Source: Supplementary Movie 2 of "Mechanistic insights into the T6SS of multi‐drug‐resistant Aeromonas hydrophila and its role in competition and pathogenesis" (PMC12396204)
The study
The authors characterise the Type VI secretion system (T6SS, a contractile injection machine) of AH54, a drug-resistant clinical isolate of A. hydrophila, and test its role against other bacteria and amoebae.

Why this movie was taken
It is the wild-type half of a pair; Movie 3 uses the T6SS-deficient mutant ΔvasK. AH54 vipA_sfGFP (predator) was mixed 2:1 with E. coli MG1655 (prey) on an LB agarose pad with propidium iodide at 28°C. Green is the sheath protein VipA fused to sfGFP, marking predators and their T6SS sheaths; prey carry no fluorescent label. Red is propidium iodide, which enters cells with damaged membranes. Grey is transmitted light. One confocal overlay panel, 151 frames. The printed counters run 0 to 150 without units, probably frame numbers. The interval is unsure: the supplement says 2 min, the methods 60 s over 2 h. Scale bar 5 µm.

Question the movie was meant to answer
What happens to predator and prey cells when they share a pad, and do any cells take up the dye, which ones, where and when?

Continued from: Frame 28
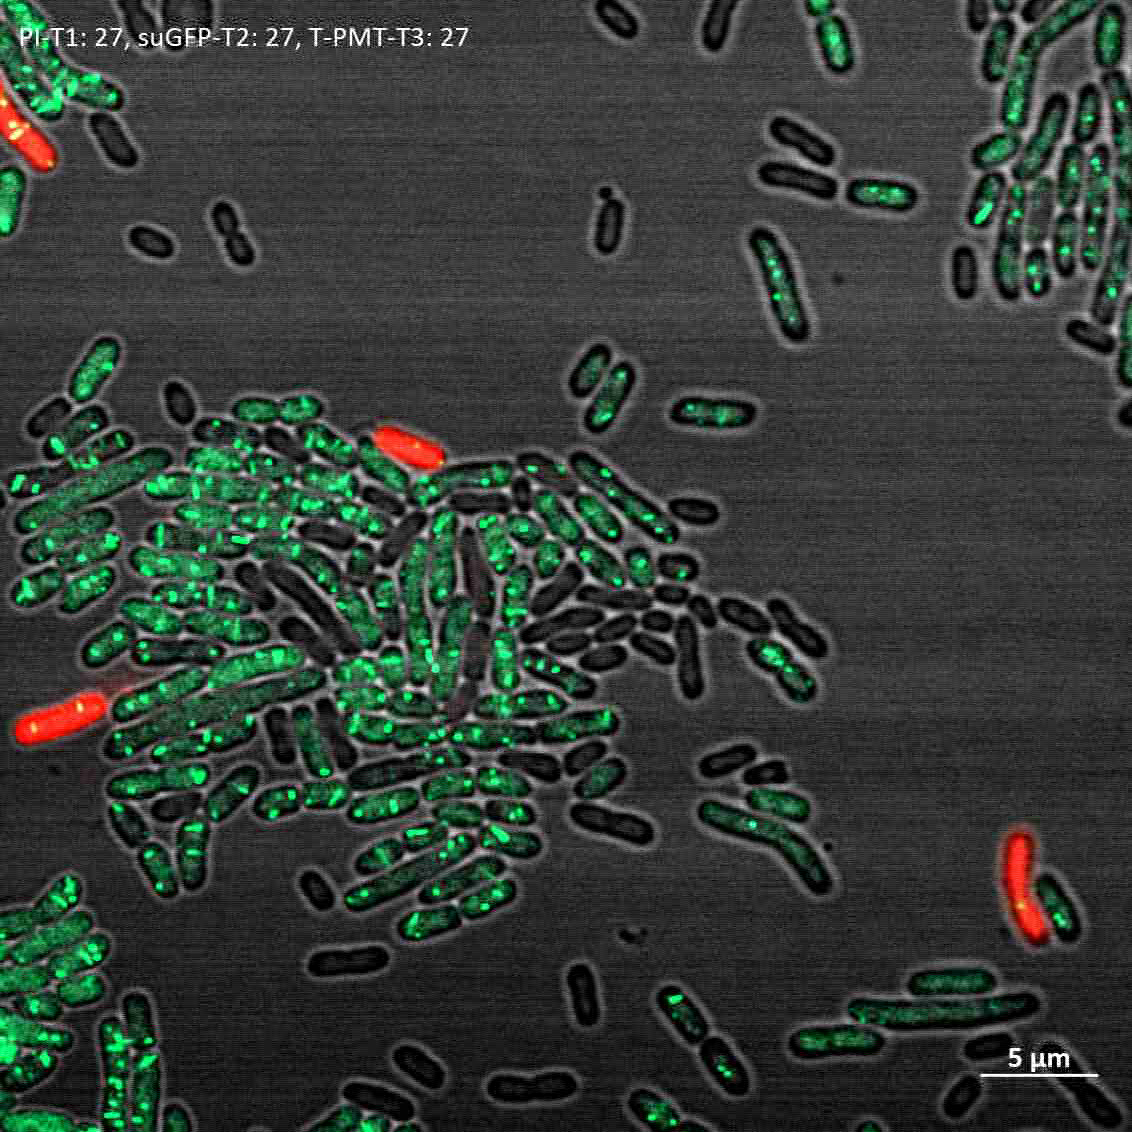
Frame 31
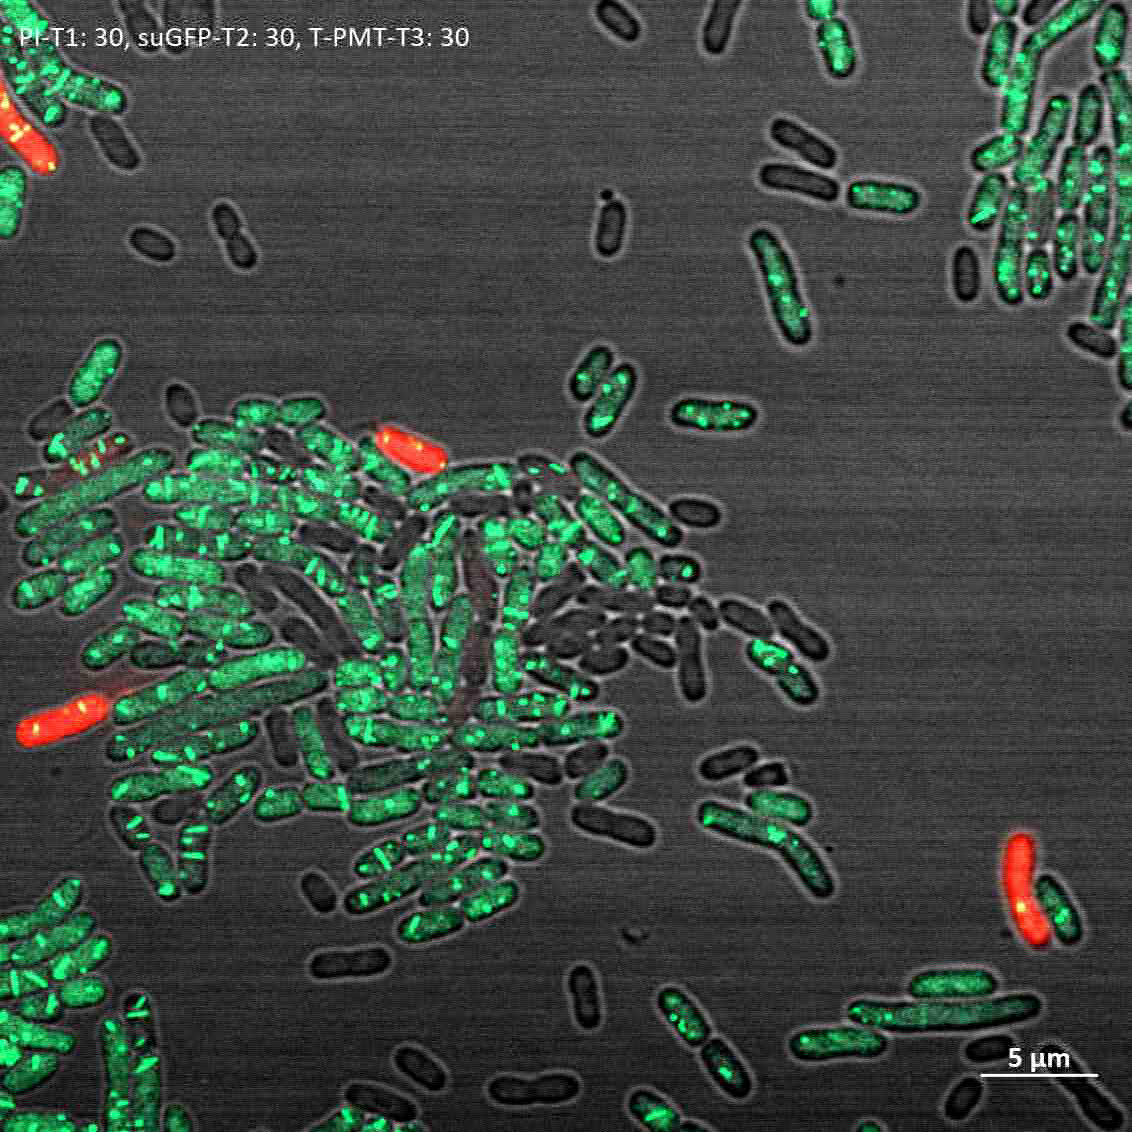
The clearest new envelope failure is in a predator, not in prey. At the upper left edge of the central cluster, the *A. hydrophila* that had already lost its diffuse VipA excluded propidium iodide at first, then began to stain within the interval, and its body is now plainly tinted around its bars. The drained pool and halted bars came before the dye, so this cell was probably failing before its envelope leaked. Sheaths evidently can remain assembled as a cell becomes leaky, supporting the view that the dead cells with fixed spots were predators. The cause is unclear. *E. coli* MG1655 has no T6SS to fire back, so spontaneous lysis or a hit from a neighbouring predator is more likely, and neither is shown.

The upright dark column in mid-cluster remains faintly tinted but has not filled with dye, so its leak is still partial.

At the cluster's lower left, one predator keeps several VipA bars across its width at every time point, even when outlines are sharp. Those bars are therefore real, perhaps extended sheaths waiting to fire, although the wider increase in bars again coincides with softened outlines.

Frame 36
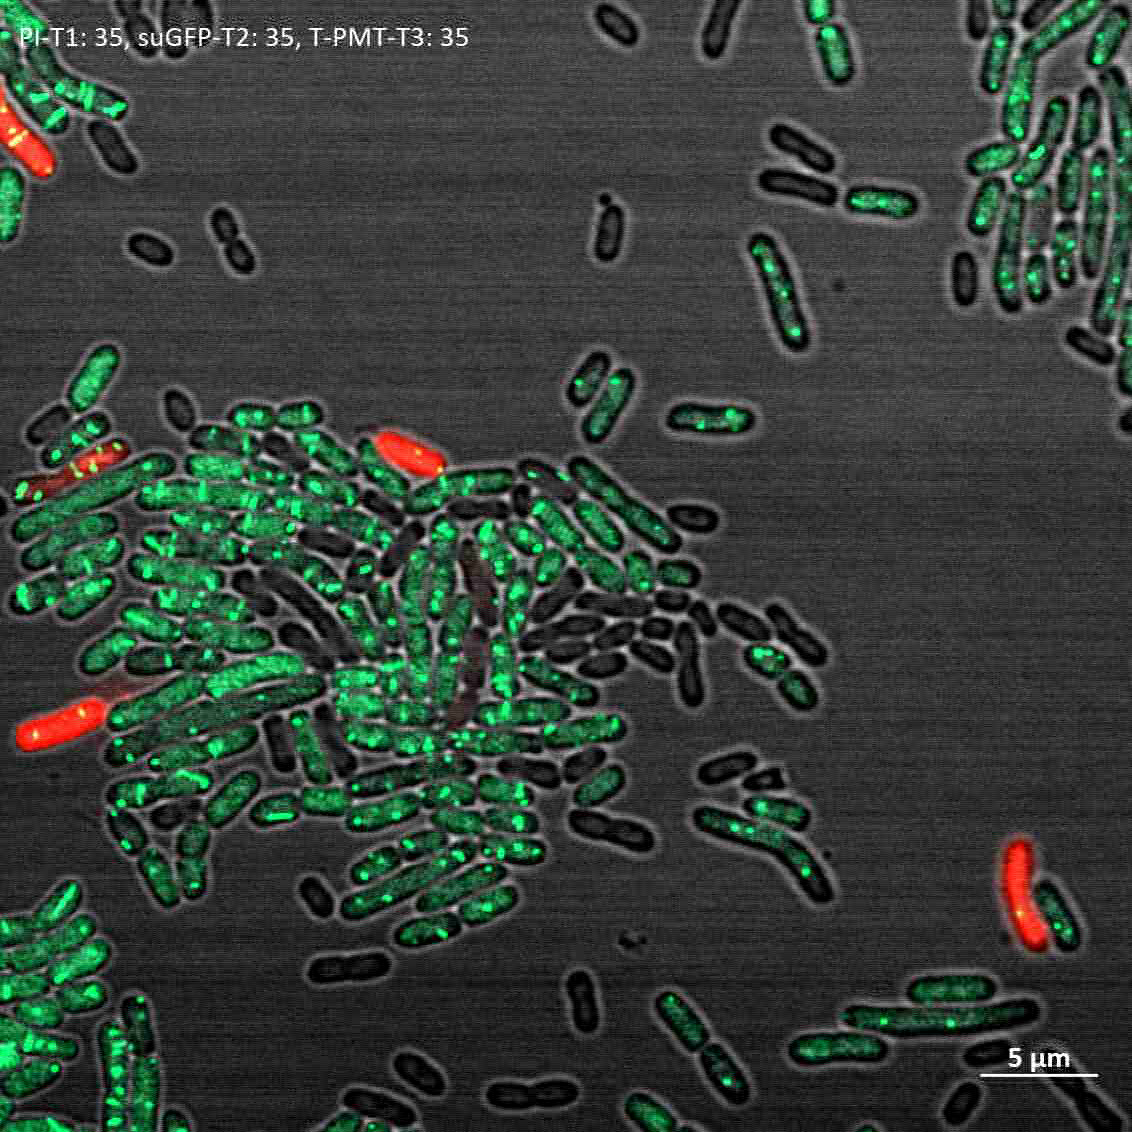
The leaky predator at the upper left edge of the central cluster is losing its permeability barrier further. Propidium has strengthened over the interval, most at one end, while its VipA bars stay in nearly the same places. Almost no diffuse VipA surrounds them, and because that pool had gone before the dye entered, masking by the dye does not explain the loss; the subunits were probably built into the bars, degraded or leaked out. Without the ATP that ClpV needs, these sheaths probably cannot be recycled, which would explain the fixed spots in the older dead cells.

Live *A. hydrophila* behave differently. At the cluster's lower left, the predator with crosswise VipA bars lost them over successive time points and is now mostly diffuse, while a nearby predator gained a bar along its long axis and kept it for several time points. This corrects the idea that the crosswise bars were a lasting store of sheaths; they turn over too, though sharper focus may exaggerate their loss.

The mid-cluster dark column stays faintly tinted, and most dark cells, touching predators or isolated, still exclude the dye.

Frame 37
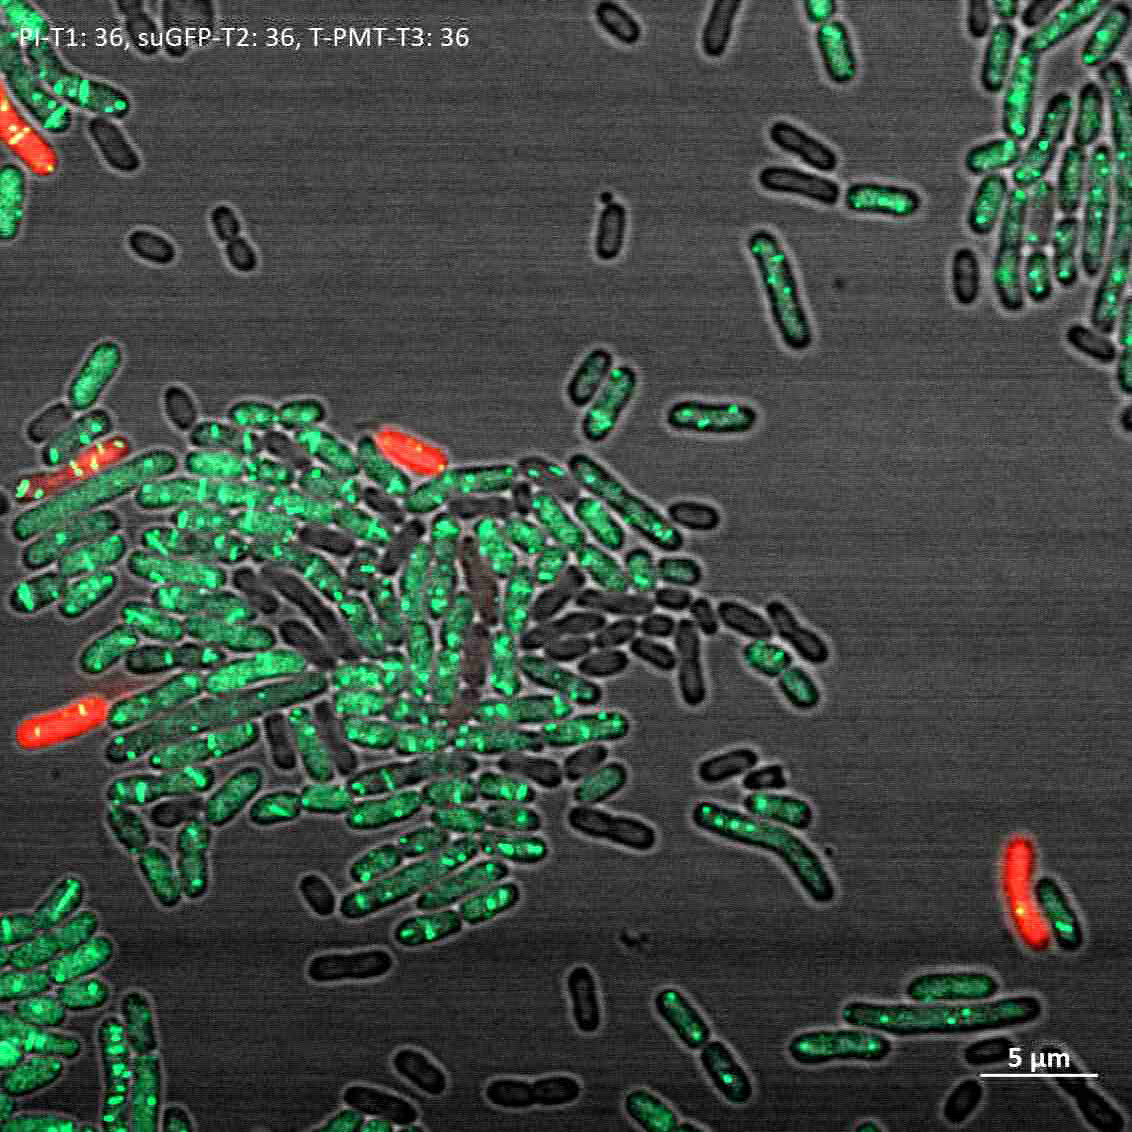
The live predators turned over or repositioned sheaths within this single step, while the leaky predator at the central cluster's upper left kept its VipA bars essentially in place, further supporting the idea that sheaths stop cycling once the envelope fails. At the cluster's lower left, the *A. hydrophila* that held a bar along its long axis now shows an oblique one, so the sheath either swung round or was replaced. A neighbour gained a bar across its width, and the long bent predator outside the cluster now has its foci mainly toward one end. The predator beside the curved dead cell gained short bars, but one such appearance does not show that it is responding to its neighbour.

The mid-cluster dark column remains faintly stained. Its tint looks slightly clearer, but the transmitted-light layer also brightened, so further leakage is not established. Other dark cells still exclude propidium iodide, including those pressed against armed predators.

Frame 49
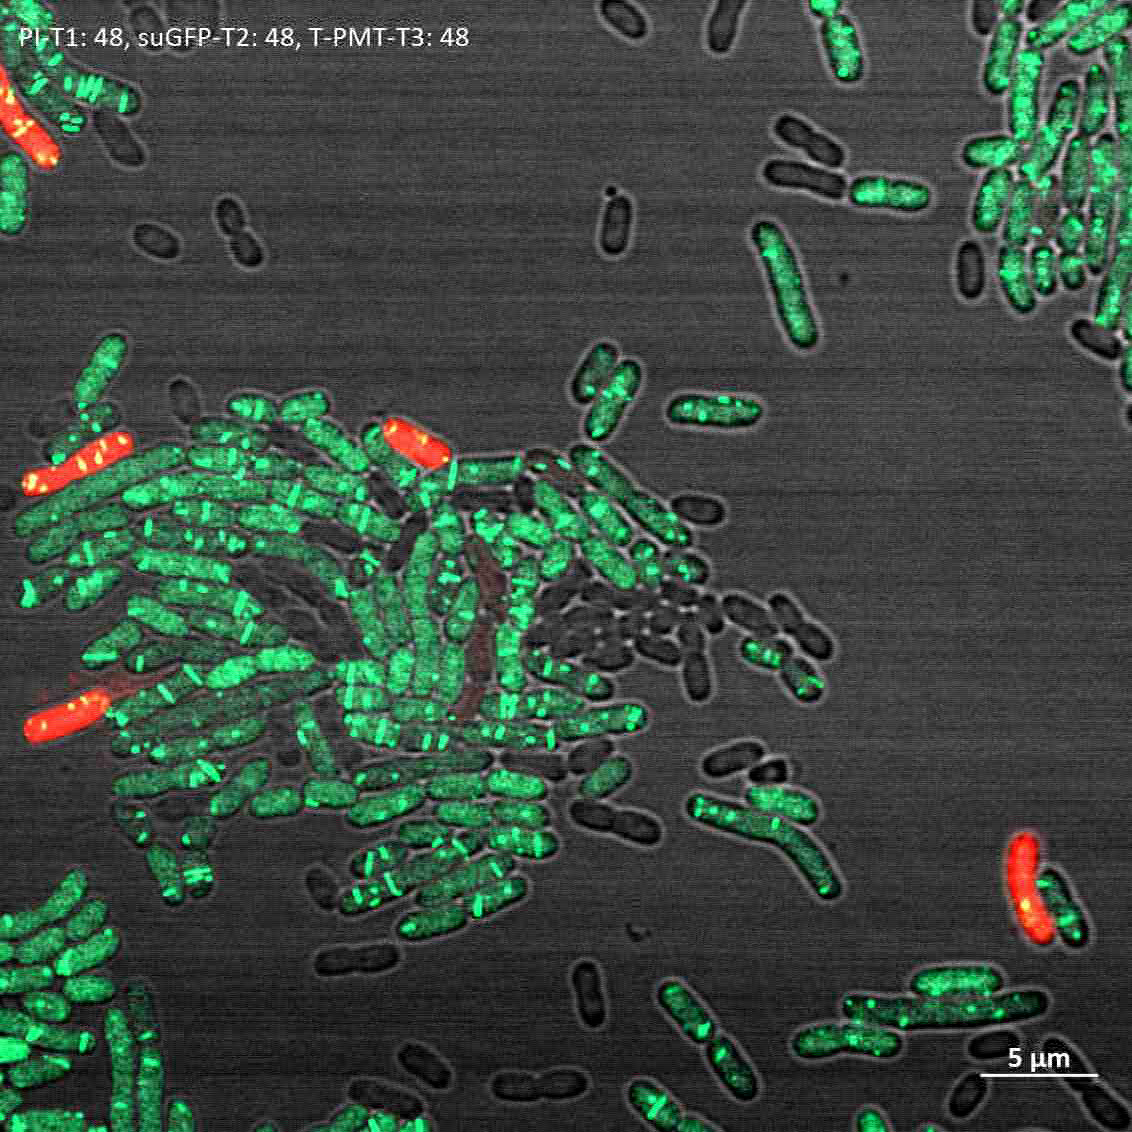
The leaky predator at the central cluster's upper left has now lost its permeability barrier almost completely. Propidium brightened progressively and spread along the whole *A. hydrophila* body, so it now matches the older dead cells, while its VipA bodies stay in nearly the same places. This slow filling directly supports the earlier reading that the dead cells with fixed VipA spots were once predators; what killed this one is still not shown.

Live neighbours keep cycling: at the cluster's lower left edge, a predator that had mainly dots gained paired VipA bars across its width. The longer bars elsewhere coincide with softened outlines, so focus again exaggerates them.

The upright mid-cluster column now carries a more continuous propidium tint, yet far weaker than in the dead predators. That fits a sustained partial leak, or prey that have lost much of their nucleic acid. The dark prey-like group on the cluster's right, also touching predators, still excludes the dye, as do isolated dark cells.

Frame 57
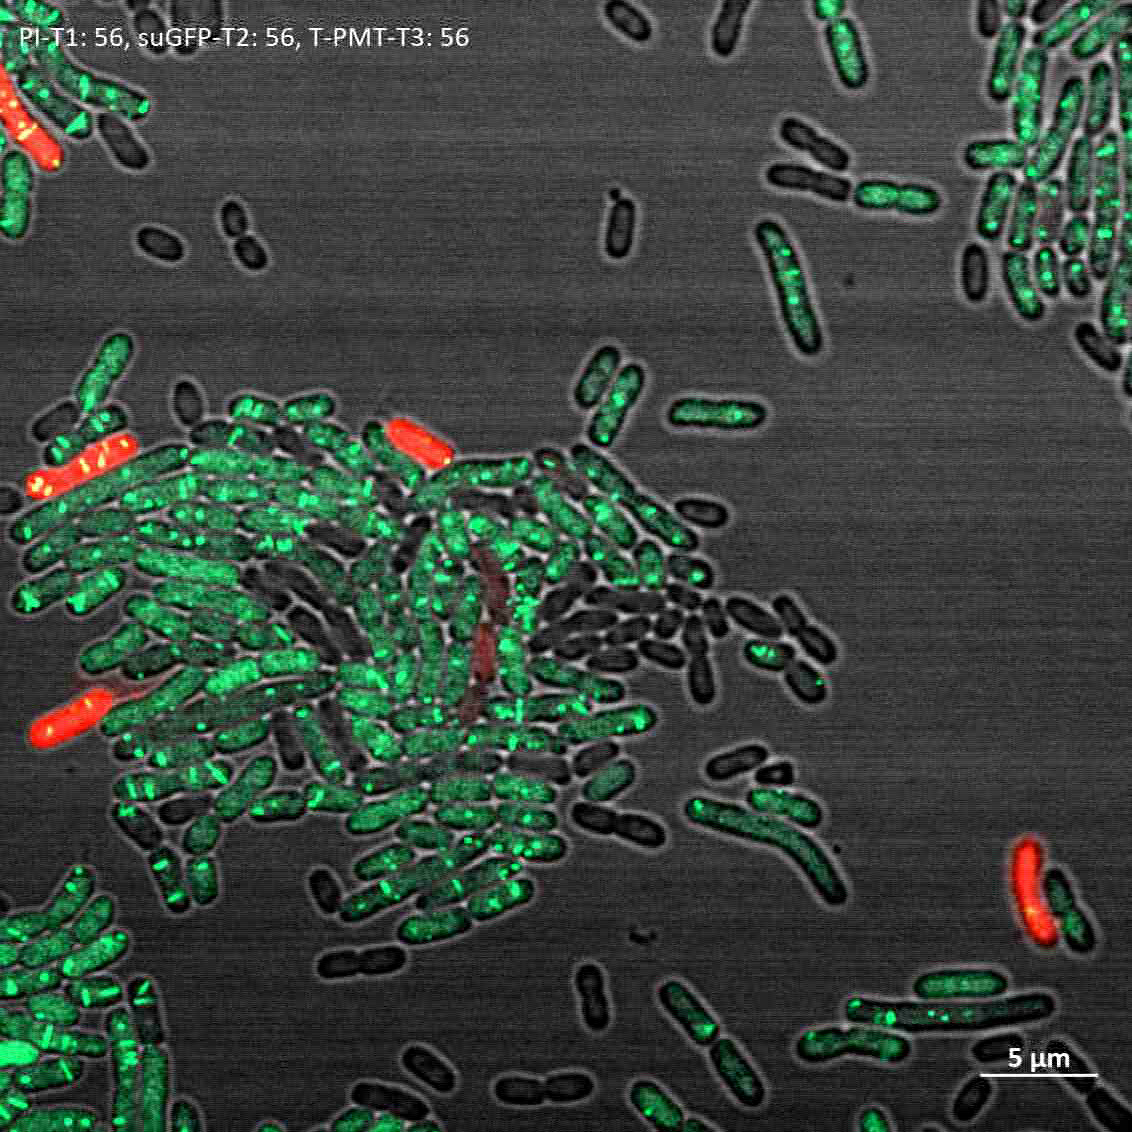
One mid-cluster prey-like cell now begins to fail in earnest. The upright column resolves into separate, narrow, propidium-positive bodies flanked by predators carrying VipA foci, which corrects the earlier impression of a continuous tint. The lower narrow cell held a weak, steady stain until 54, then about tripled it by 55 and brightened again by 56, while the cells above and below it stayed faint. Outlines were hardly sharper when the jump began, so this is faster leakage rather than better focus, possibly from T6SS effectors.

The shrunken dark cell outside the cluster is now only about 1.7 µm long yet still excludes the dye, while the dark cell beside it has kept lengthening. The dark cells in the pocket to the left and in the group on the right also keep intact outlines and stay unstained.

Near the cluster's top right, a second predator may be dying: a faint tint marks a body with little diffuse VipA, whose VipA bars held their places over several time points. Healthy predators turn sheaths over; at the cluster's lower left, one formed crossed long bars, then an oblique bar, and now holds shorter bars across its width.

The predator beside the isolated dark pair has developed a midcell constriction, so growth continues too.

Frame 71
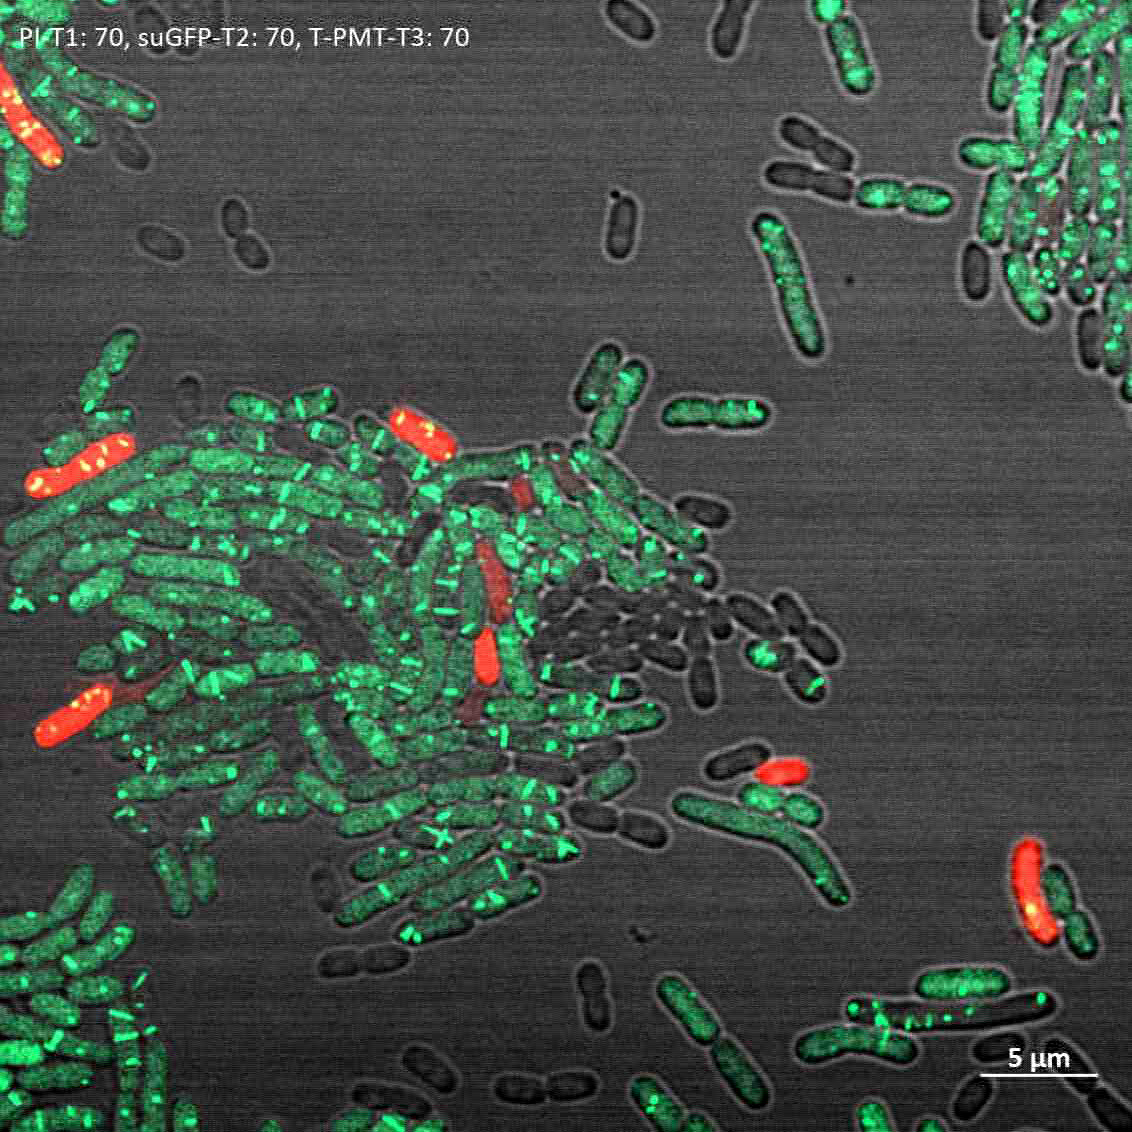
Prey-like cells now clearly lose their permeability barrier, and they do so beside predators. Outside the central cluster, the shrunken dark cell touching an *A. hydrophila* excluded propidium until 62, was tinted at 63 and bright at 64, with no VipA inside, making it the strongest prey-kill candidate yet. It had shortened to about 1.6 µm beforehand and swelled back to roughly 2.1 µm as it stained. That order suggests early damage that drew in the cytoplasm, then an abrupt rupture that let water and dye in. The dark cell next to it still excludes propidium.

In mid-cluster, the lower narrow body reached intense staining by about 60 and stayed bright, while the one above grew roughly fourfold brighter yet remains well short of it. Their weak early stain therefore did not mean that they lacked nucleic acid. Another small body near the cluster's top also began staining.

These contacts fit T6SS injection of wall- or membrane-damaging effectors, but no shot is resolved. Isolated dark cells remain dye-free, yet so does most of the crowded right-hand group, so killing is patchy. A lone predator has meanwhile gained a midcell constriction.

